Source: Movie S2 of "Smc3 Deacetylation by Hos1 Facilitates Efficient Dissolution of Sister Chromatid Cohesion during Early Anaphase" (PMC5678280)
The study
The authors use budding yeast to ask whether Hos1, the enzyme that removes acetyl groups from the cohesin subunit Smc3, has any immediate role in anaphase. Hos1 carries an auxin-inducible degron, so adding auxin (NAA) destroys it within the current cell cycle.

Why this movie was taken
It is the Hos1-depleted example, to be compared with wild-type and Wpl1-depleted cells. hos1-aid cells were released from G1 arrest into medium with 0.5 mM NAA and imaged live at 25°C. Blue: histone H2B (Htb2-CFP), chromosomes. Red: both spindle pole bodies (Spc42-mCherry) and the myosin ring at the bud neck (Myo1-mCherry). Single panel; deconvolved projection of 7 to 9 planes 0.7 µm apart. One image every 2 min, played at 3 images per second, so file frames repeat. No clock or scale bar is visible in the frames supplied.

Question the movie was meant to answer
How do the chromosomes behave relative to the spindle poles and bud neck, and with what timing, when Hos1 is depleted?

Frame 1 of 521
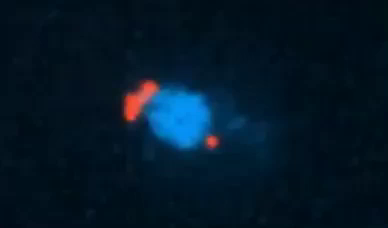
This budding yeast cell appears to be in metaphase or just before anaphase, with replicated chromosomes still in one undivided mass beside the bud neck. Histone H2B marks that single rounded mass. Myo1 forms a ring at the neck, seen nearly edge-on as a bar with two bright ends. One Spc42-labelled spindle pole body lies across the chromatin, on the side away from the neck. The other is probably merged with the Myo1 signal, which would give a short bipolar spindle spanning the nucleus toward the neck, but both poles could instead be unresolved in the one spot.

Yeast divides with its nuclear envelope intact, so the spindle must pull the genome through this neck. From other work, Eco1 acetylates Smc3 in S phase, stabilising the cohesin rings that hold sister chromatids together against microtubule tension. At anaphase, separase cleaves cohesin's Scc1 subunit, and Hos1 deacetylates Smc3, which is known to recycle it for the next cycle. Here auxin should have destroyed Hos1, so Smc3 should stay acetylated after cleavage. The test is whether the sisters still part promptly and follow their poles, or lag behind; this frame cannot yet say, and Hos1 loss itself is not visible.

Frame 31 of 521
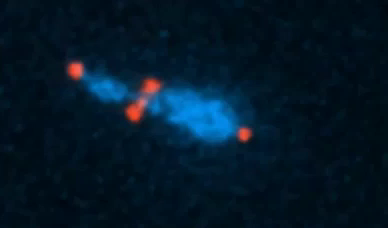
The cell has entered anaphase: its spindle is lengthening and driving one pole through the neck into the bud, but most of the genome has not yet followed. Over about three image steps, roughly 6 min, Spc42 first appears beyond the Myo1 ring and the poles then move steadily apart, the largest step coming first. The Myo1 bar shows a smaller lower end once the pole has left, which supports the earlier guess that this pole was merged with the ring.

The chromosomes lag behind that pole. At first only a faint histone strand crosses the neck, then a small mass grows behind the bud pole, while most chromatin stays in the mother, stretched along the spindle. The chromatin leading into the bud is probably centromeric, attached to short kinetochore microtubules, with the arms trailing. Persistent cohesion on acetylated Smc3 could hold those arms back, but so could normal arm stretching, sister intertwining or squeezing through the neck. Only the timing against wild type can separate these.

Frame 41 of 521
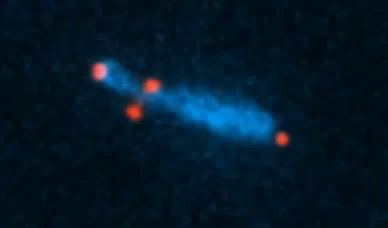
The spindle has slid back toward the mother within one image step, about 2 min, while lengthening only slightly. The mother pole moves deeper into the mother and the bud pole retreats toward the neck, but pole-to-pole distance grows by only about 8%. The Myo1 ring stays put, so the spindle moved through the cell. Probably dynein on astral microtubules at the mother cortex won a brief tug of war; similar back-and-forth movements are known in normal yeast anaphase.

The chromosomes remain one connected stretch through the neck. Bud chromatin has shortened against its pole, while the mother mass has been drawn out into a longer, thinner band. Chromatin in the bud has gained nothing, and probably lost a little as the spindle moved back. Incompletely resolved arms could keep the two sides joined, but sister arms that are already free and merely overlap would look the same. The ring has not narrowed, so constriction is not yet visible.

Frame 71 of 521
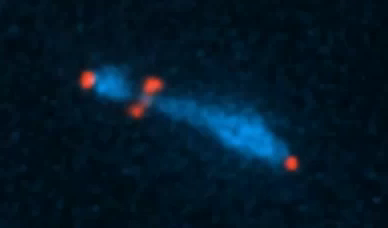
The spindle is pulling the chromosomes toward both poles, but unequally: most of the genome is still in the mother about 6 min after the backward slide. The spindle lengthens by about 13%, nearly all of it in the first two image steps, so elongation is slowing. At first both Spc42 poles move outward, with the bud pole regaining ground. In the last step the whole spindle slides toward the mother again, at almost constant length, so the tug of war between the two cortices continues.

In the mother, chromatin concentrates toward its pole and thins into a tail at the neck. In the bud, chromatin first stretches back to the neck in small clumps and reaches nearly a quarter of the total histone signal. It then gathers into a wider, rounder mass behind its pole and falls to about a fifth as the spindle slides back. Only faint histone signal now crosses the neck, so any connection is thin, but DNA can still be drawn back through it.

The large mother mass probably still includes bud-destined arms. Persistent cohesion after Hos1 loss could delay them, as could unresolved intertwining or slow arm recoil. The Myo1 ring has not narrowed, leaving the passage open.

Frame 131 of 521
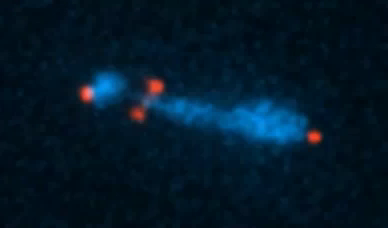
The cell is stalled partway through segregation: its poles are well apart, but about 24 min after the bud pole first appeared beyond the neck, roughly four fifths of the histone signal remains in the mother. The bud share only fluctuates between about 15 and 19% over these 12 min. The spindle also nearly stops lengthening, gaining only about 5% with small reversals. Its mother pole swings sideways and outward, probably pulled by astral microtubules, so the spindle pivots around the neck.

The mother chromatin briefly gathers into a rounded mass with a faint tail, then stretches out again within one image step. It can therefore compact partly, but its trailing portion never retracts from the neck. The bud mass narrows, then rounds up without net gain, and faint histone signal still reaches the neck.

A likely wild-type cell from the same study already has half its histone signal in the bud about 16 min after its pole crosses, and its spindle is still lengthening then, so this cell is late. Wild-type sisters also keep some residual cohesion, and their arms stretch and recoil from centromere to telomere (PMC2938479). Persistent cohesion on acetylated Smc3 could prolong that, and linked arms could also resist the spindle. Residual intertwining or poor compaction could do the same. The Myo1 ring remains wide, so constriction has not trapped the DNA.

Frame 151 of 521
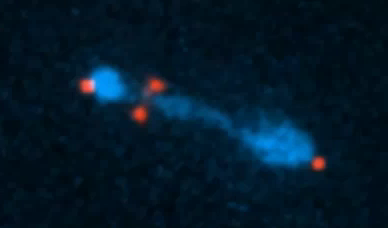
Segregation has resumed after the apparent stall, so the arms look slow to separate rather than permanently blocked. Over these 4 min the bud chromatin becomes markedly brighter, denser and rounder behind its pole, while the mother's trailing strand thins and dims. The bud's share of the total histone signal rises from about a fifth to more than a quarter. Compaction alone would brighten the mass without raising its share, so DNA has very probably passed into the bud.

The mother chromatin gathers toward its own pole, leaving a fainter tail that thickens again near the neck. That thicker piece is probably bud-destined arms still waiting to cross, since faint histone signal continues through the neck.

The spindle first slips toward the bud, then back as its mother pole swings sideways, lengthening by about 5% overall. This added stretch may help draw out the arms, which fits gradual loss of residual cohesion or of sister intertwining. About 28 min after the bud pole first appeared beyond the neck, the Myo1 ring has still not narrowed.

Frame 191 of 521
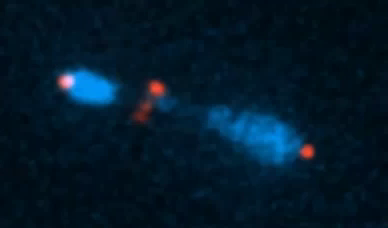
The two sets of sister chromosomes are finally resolving, about 36 min after the bud pole first appeared beyond the neck. The histone-marked strand first breaks into a clump beside the neck, with a nearly dark gap between it and the mother mass. The clump then fades as the bud chromatin grows and briefly tails back to the ring. By the end the bud holds a much larger, dense mass with nearly two fifths of the histone signal, up from just over a quarter, and only a faint remnant waits on the mother side. This supports the earlier guess that the trailing piece was bud-destined arms.

Pole-to-pole distance dips slightly and stays flat until a rise of about 5% in the last step. Much of this transfer therefore probably depends on the arms coming free and recoiling toward the bud pole rather than on further elongation. Late loss of residual cohesion fits, as does late decatenation or condensation; very thin threads could remain undetected. One side of the Myo1 ring dims, but the ring has not clearly narrowed, so the passage stays open for the latecomers.

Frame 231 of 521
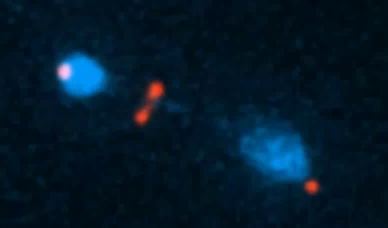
The two genomes are now largely separated into compact masses at opposite poles, about 44 min after the bud pole first appeared beyond the neck. Over these 8 min, the bright remnant on the mother side of the neck fades first, as the bud chromatin briefly extends a faint strand toward the ring and then rounds up. The bud's histone share rises to about 46%, so the last large piece of bud-destined arms has probably crossed. The mother chromatin recoils later, shortening its neck-facing tail over the last two image steps. Very faint histone wisps remain near the neck, so a few arms or thin threads may still lag.

The spindle lengthens by about 9%, mostly in the middle two steps, starting as the remnant fades. After the long plateau this suggests that loss of a last tether, from residual cohesion or intertwining, relieved resistance, but renewed microtubule sliding could also have stretched the arms free. The dim side of the Myo1 ring has brightened again without narrowing, so the earlier dimming did not herald constriction.

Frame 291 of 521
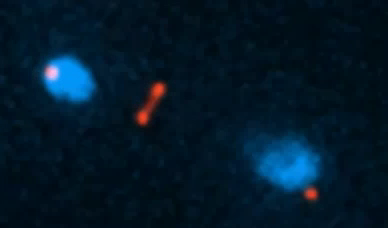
The last visible DNA has cleared the neck, and the two genomes are now separate masses with roughly equal histone signal, about 56 min after the bud pole first appeared beyond the neck. The faint mother-side wisp disappears first, while a thin histone strand joins the bud chromatin to the Myo1 ring. A small clump then shows beyond the ring in the bud, reaches the bud mass at the next step, by about 50 min, and merges with it over about 4 min. This supports the earlier reading of the wisps as bud-destined DNA, perhaps telomere-proximal arm or late-segregating rDNA. Its recoil suggests freed DNA compacting toward its attached centromere, which fits late loss of residual cohesion or of intertwining. In other work rDNA separates independently of cohesin (PMC2938479), so cohesion would explain an arm better than rDNA.

The mother chromatin also rounds up, though less densely. Pole separation dips briefly as the bud pole swings, then recovers to about 5% above its start, so the recoil needed no sustained elongation. The Myo1 ring remains uncontracted; a likely wild-type cell, imaged the same way, has already closed its ring by about 40 min.

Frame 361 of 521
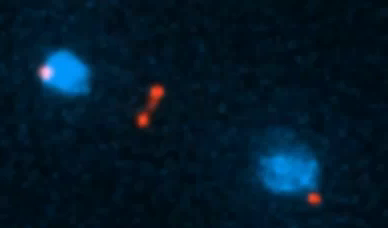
The two genomes stay apart, but the cell remains in late anaphase, about 70 min after the bud pole first appeared beyond the neck. No visible histone signal returns to the neck, which supports the earlier reading that the last visible DNA had cleared it.

The bud chromatin rounds up, then pushes out a point toward the ring for one image step and pulls it back over the next few minutes. A thread too thin to detect may have tugged on it, but nuclear reshaping or microtubule forces could do the same. The mother chromatin stays more diffuse, with a faint neck-facing fringe, so its arms are probably less compact.

The mother pole swings sideways and returns while the spindle ends about 3 to 4% longer with a brief dip, so astral pulling probably continues and the spindle has not collapsed. The Myo1 ring keeps its width. Visible clearance is therefore not enough to start constriction promptly, and mitotic exit is probably delayed. The likely wild-type cell contracts its ring under the same imaging, so illumination alone is an unlikely cause, though one cell cannot tie the delay to Hos1 loss.

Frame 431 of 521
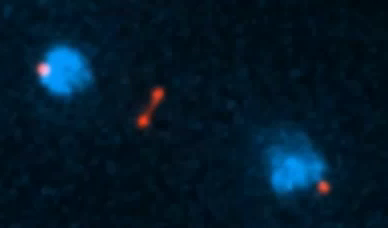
The cell is still held in late anaphase about 84 min after its bud pole first appeared beyond the neck, with segregated genomes and no sign of mitotic exit. The spindle gains about 3% in one image step as the mother pole swings sideways, then its length stays flat for the remaining 8 to 10 min. Elongation has probably reached its limit. In a likely wild-type cell the poles draw back together after the ring closes, as expected once the spindle comes apart. Here they do not, so the spindle has probably not disassembled.

The bud chromatin remains a dense mass against its pole, with no lasting point or tail toward the neck, which weakens the idea of a persistent tether. The mother chromatin keeps changing shape, briefly sending a lobe toward its pole. Its faint fringe persists on the side away from the pole, where the nucleolus normally lies, so it may be loosely packed rDNA rather than lagging arms.

The Myo1 ring dims but keeps nearly its full width, unlike a contracting ring, which shortens as it fades. The missing contraction therefore probably reflects delayed exit signalling, which in yeast triggers the septin splitting that permits constriction (PMC6545438). Whether Hos1 loss causes the delay cannot be told from one cell.

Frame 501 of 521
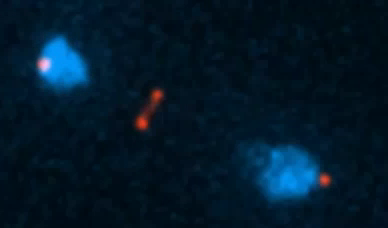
The cell remains in late anaphase about 98 min after its bud pole first appeared beyond the neck, with its genomes separated and still no mitotic exit. Pole separation stays flat to within about 1 to 2% over these 14 min, so the spindle has probably not disassembled. The Myo1 ring dims a little more but keeps its width, which again suggests that exit signalling is delayed. The likely wild-type cell closed its ring about an hour earlier on this clock under the same imaging, so the delay is not simply what illumination does, but its link to Hos1 is unproven.

The mother nucleus is the part that changes. Its bright chromatin flattens into a band, then rounds up over the last 4 to 6 min as the pole swings around it. The faint histone fringe shifts too, staying roughly opposite the pole. This fits a nucleus being turned by astral microtubules and supports the reading of the fringe as nucleolar rDNA, although it now faces the neck and loose arms are not excluded.

The bud chromatin becomes angular, with a blunt corner on its neck side that persists for several minutes. No strand extends from it, so nuclear reshaping is likelier than a tether.

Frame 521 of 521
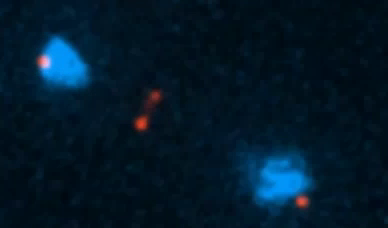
The cell ends the movie still in late anaphase, about 102 min after its bud pole first appeared beyond the neck, with its genomes apart and no clear mitotic exit. The mother pole swings sideways in the last image step, and pole separation falls by about 3% overall. That is probably rotation by astral microtubules, partly out of the projected plane, because in a likely wild-type cell the poles later come 20 to 45% closer once the ring has gone.

The mother chromatin first spreads loosely, then condenses into a denser, curved band as the pole swings. The faint fringe still lies opposite the pole, as expected for rDNA. The bud chromatin rounds and becomes angular again without a strand, which supports nuclear reshaping over a tether. One end of the Myo1 ring dims, but the ring keeps its width and an earlier one-sided dimming recovered, so constriction is not established.

Overall, this Hos1-depleted cell separated its poles early, but its last visible DNA cleared the neck only about 50 min after its pole crossed, against about 18 min in the likely wild-type cell. Slow resolution of the arms, with persistent cohesion on acetylated Smc3 a plausible cause, fits best; one cell of each kind cannot establish it.

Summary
Budding yeast pulls its genome through a narrow neck, so the spindle can separate the sisters only as fast as their arms come free. This cell begins with one undivided chromatin mass beside the Myo1 ring. One image step later its bud pole is already through the neck; times below count from that image. By 4 min about a fifth of the histone signal is in the bud, but then transfer stalls for about 20 min while the spindle slides back and forth and nearly stops lengthening. Transfer resumes near 28 min, and by 36 min the bud holds nearly two fifths of the signal while a remnant waits at the neck. The spindle lengthens again as that remnant goes, and the last visible DNA clears by about 50 min, leaving roughly equal masses. Poles stay far apart until the end, at 102 min, without ring contraction, so the spindle has probably not disassembled.

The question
The movie largely answers the question for one cell: the poles separate early, while chromatin trails through the neck and clears late. Frame 71 shows the unequal, stretched genome, frame 191 the separating masses and neck-side remnant, frame 261 the clear neck, and frame 361 two separate masses. In the likely wild-type movie, chromatin also trails at first, but half the histone signal is in the bud by about 16 min and the neck clears by about 18 min. The likely Wpl1-depleted cell reaches half by about 12 min. This cell is therefore late by roughly 30 min, which fits Hos1 being needed for prompt arm separation, with Smc3 left acetylated. The ring stays wide, so constriction did not trap the DNA. However, one cell of each kind cannot establish cause, and which movie is which is inferred from file order. Hos1 loss, Smc3 acetylation and cohesin are unseen. Intertwining or poor condensation could contribute.

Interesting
First, the Myo1 ring keeps nearly its full width, though it dims, for about 52 min after visible DNA clears, whereas both comparison cells close theirs by about 40 min under the same imaging. Chromatin at the neck is a poor explanation, because in topoisomerase II mutants the ring contracts before the bridge resolves (PMC12577367). Delayed mitotic exit is likelier. The persistence is clear; its cause, and whether it is typical of Hos1 loss, are uncertain. Imaging Cdc14 release and tubulin, with and without auxin, would test it.

Second, the mother retains most chromatin early, yet the bud mass ends denser. Both comparison cells also end with a denser bud mass, and total histone signal is about equal on the two sides, so the density difference is probably general rather than a result of late arm release. Volume measurements of both nuclei would test whether a smaller bud nucleus explains it.

Third, the spindle's lengthening plateaus while chromatin is stretched through the neck and resumes as the last large piece crosses, with discrete pieces recoiling toward the bud mass. Linked arms may resist the spindle and lose their last links at different times. The sequence is clear; the causal order is a guess. Tagged telomeres and rDNA could identify the pieces, while cleaving residual cohesin or boosting topoisomerase II could distinguish cohesion from intertwining.

